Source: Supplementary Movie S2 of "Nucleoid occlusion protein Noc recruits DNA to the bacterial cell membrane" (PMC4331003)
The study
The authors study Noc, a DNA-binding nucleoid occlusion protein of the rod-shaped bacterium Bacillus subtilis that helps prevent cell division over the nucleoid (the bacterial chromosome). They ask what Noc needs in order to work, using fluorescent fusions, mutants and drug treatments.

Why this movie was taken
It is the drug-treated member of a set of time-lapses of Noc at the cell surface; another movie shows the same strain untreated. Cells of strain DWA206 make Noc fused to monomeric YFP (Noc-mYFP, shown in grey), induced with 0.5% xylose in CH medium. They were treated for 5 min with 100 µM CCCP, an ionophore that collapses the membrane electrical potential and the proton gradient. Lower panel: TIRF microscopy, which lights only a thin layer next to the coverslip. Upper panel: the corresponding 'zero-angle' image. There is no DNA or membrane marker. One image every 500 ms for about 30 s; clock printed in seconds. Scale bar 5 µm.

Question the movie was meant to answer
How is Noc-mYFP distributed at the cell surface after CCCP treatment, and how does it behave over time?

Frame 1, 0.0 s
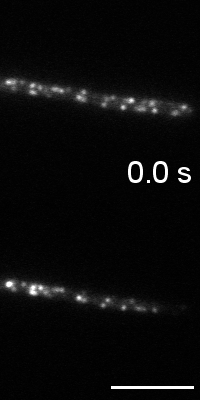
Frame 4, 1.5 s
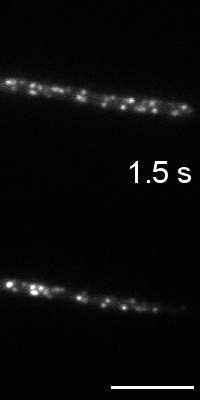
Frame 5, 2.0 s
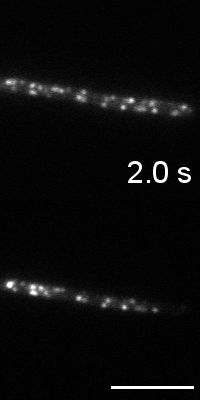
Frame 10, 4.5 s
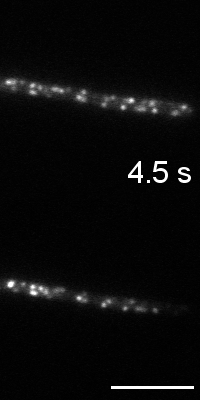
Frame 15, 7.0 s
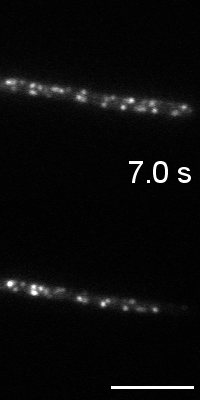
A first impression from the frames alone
Noc clusters stay at the surface and are laterally frozen after CCCP: quieter, not released. Seen: nearly every TIRF focus can be matched from start to finish. Order and spacing are kept, and individual movement is mostly under 0.1 µm once shared creep is removed. Established: some amphipathic-helix proteins such as MinD need the membrane potential, and energy poisons can also slow bacterial chromosome loci and the cytoplasm. The earlier summary found foci in the untreated movie moving about twice as far. Inference: Noc's surface hold either tolerates potential loss or is backed up by many weak contacts per DNA-bound cluster. The energy-dependent part would then be the jiggling, not the attachment. Exposure was only 5 min and one rod is shown, so slow release is not excluded.

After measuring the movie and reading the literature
Ionophore-treated Noc spots stay put but barely move
In one rod-shaped cell treated with a drug that collapses the membrane voltage, spots of the DNA-binding protein Noc stay at the surface but move about half as far as in one untreated chain of cells, a contrast the authors already report.

What limits this comes first: there is one treated rod and one untreated chain, with no potential dye and no DNA marker. The movies can show how spots behave in these two fields, not why.

Noc is a DNA-binding protein that also touches the inner face of the membrane. The movie shows it after CCCP, which collapses the membrane potential. The first reader saw spots that stay at the surface and hardly move. Both halves hold, but the spots are slowed, not frozen.

The TIRF signal of the treated rod is constant over 28 s, so there is no measurable net release in that window. Fifteen of 33 tracks are long and hold 89% of detections. After shared creep of about 0.2 µm is removed, a typical treated spot moves 40 nm in 2 s, against 99 nm untreated. Under five tracker settings no treated spot exceeds the untreated median; the gap remains among well-separated spots, and injected motion of 99 nm is read as 90 nm. Dimming the treated movie or using static images with simulated noise does not reproduce it.

Several measurements go the other way. Treated spots exceed their 13 nm noise level and reach 70 nm at 20 s. At 20 s the two groups overlap. Whole-pattern correlation separates the fields only weakly. Spots flare and fade, a few are followed for only part of the movie, and the brightest are saturated.

The interpretation is partly right. The paper already says of this movie that the foci are 'still present at the cell surface' but 'virtually static'. With DNA stained, CCCP foci are no longer confined to the nucleoid and appear near the poles, while Noc lacking its membrane helix is unaffected. So where Noc attaches is potential-sensitive, and 'quieter, not released' omits the redistribution. Nigericin has no effect, and CCCP still disperses Noc in an ATP synthase mutant; this answers part of the reader's ATP question for distribution, not for motion. The authors propose stabilised helix binding that pulls Noc off DNA or fluid membrane regions. I put this family at about 65%. Whether dispersed foci keep DNA, and whether the slowing itself comes from energy loss, is untested. A later in vitro paper finds Noc on fluid membrane domains: compatible, not a test.

Verdict: real in these two fields at roughly twofold, and already stated in the source. Only the numbers and the 'slowed, not frozen' qualification are added.

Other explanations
1. First reader's version: foci remain DNA-bound clusters whose hold tolerates potential loss; only the jiggling needs energy (about 10%). For: surface signal persists; the paper finds single helices weak and clusters necessary. Against: after CCCP foci are no longer restricted to the nucleoid. Whether the dispersed foci still carry DNA is not shown, so this is not excluded.

2. General energy loss slows the chromosome or cytoplasm as the main cause of lost motion (about 15%). For: CCCP lowers ATP, and motion was never tested in the ATP synthase mutant. Against: redistribution persists in that mutant; foci lying off the DNA need not follow it. The redistribution evidence does not directly test motion.

3. Cell-to-cell, focus or tracking difference rather than drug (about 10%). For: 1 field each; untreated spots are crowded and can switch identity; the treated rod leaves the TIRF layer at one end. Against: isolated spots, five tracker settings, static, dimmed and injected-motion controls keep the gap; the authors state the same contrast. Cell-to-cell variation cannot be tested here.

4. Swapped S1 and S2 files: rejected. Nucleoid-sized groups in S1 and scattered puncta in S2 match Fig 1A and 1C.

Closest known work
Nearest: PMC4331003 (the source, opened). Same movie and same conclusion (foci still at the surface, virtually static), plus DNA stain and controls. Left as new: only a displacement estimate in one field each, and the qualification that 'static' means slowed.
PMC8429893 (opened at passages): Noc's membrane binding is CTP-switched and reversible; no CCCP passage was returned.
PMC9606368 (opened at passages): in vitro Noc gathers on fluid membrane domains; compatible with the fluid-region idea, but no potential-loss experiment in the passages read.
PMC6702220 (opened at passages): amphipathic peptide sensing fluid microdomains (PlsX), from its abstract; the passages returned did not bear on CCCP or Noc.
Strahl & Hamoen 2010 and Strahl et al 2014: known only through the source; not found and not opened.

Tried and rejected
A check crashed on a NaN after the first tracks; rerun as a check. A check failed on an unsupported argument; replaced by own registration. 'mean amp' and 'amp CV' in a check read the wrong column and are discarded; correct values are in a check. A check's crop missed most of the rod. The middle kymograph of a check missed the untreated cell. Whole-pattern correlation was a tracker-free test and separated the fields only weakly. The spot-level Mann-Whitney p (about 1e-5) is not used as evidence for a drug effect because spots share one field per condition. Rejected: repeated frames in the lower panel (changes every frame), bleaching (flat total), brightness bias, crowding as the sole cause, swapped labels.

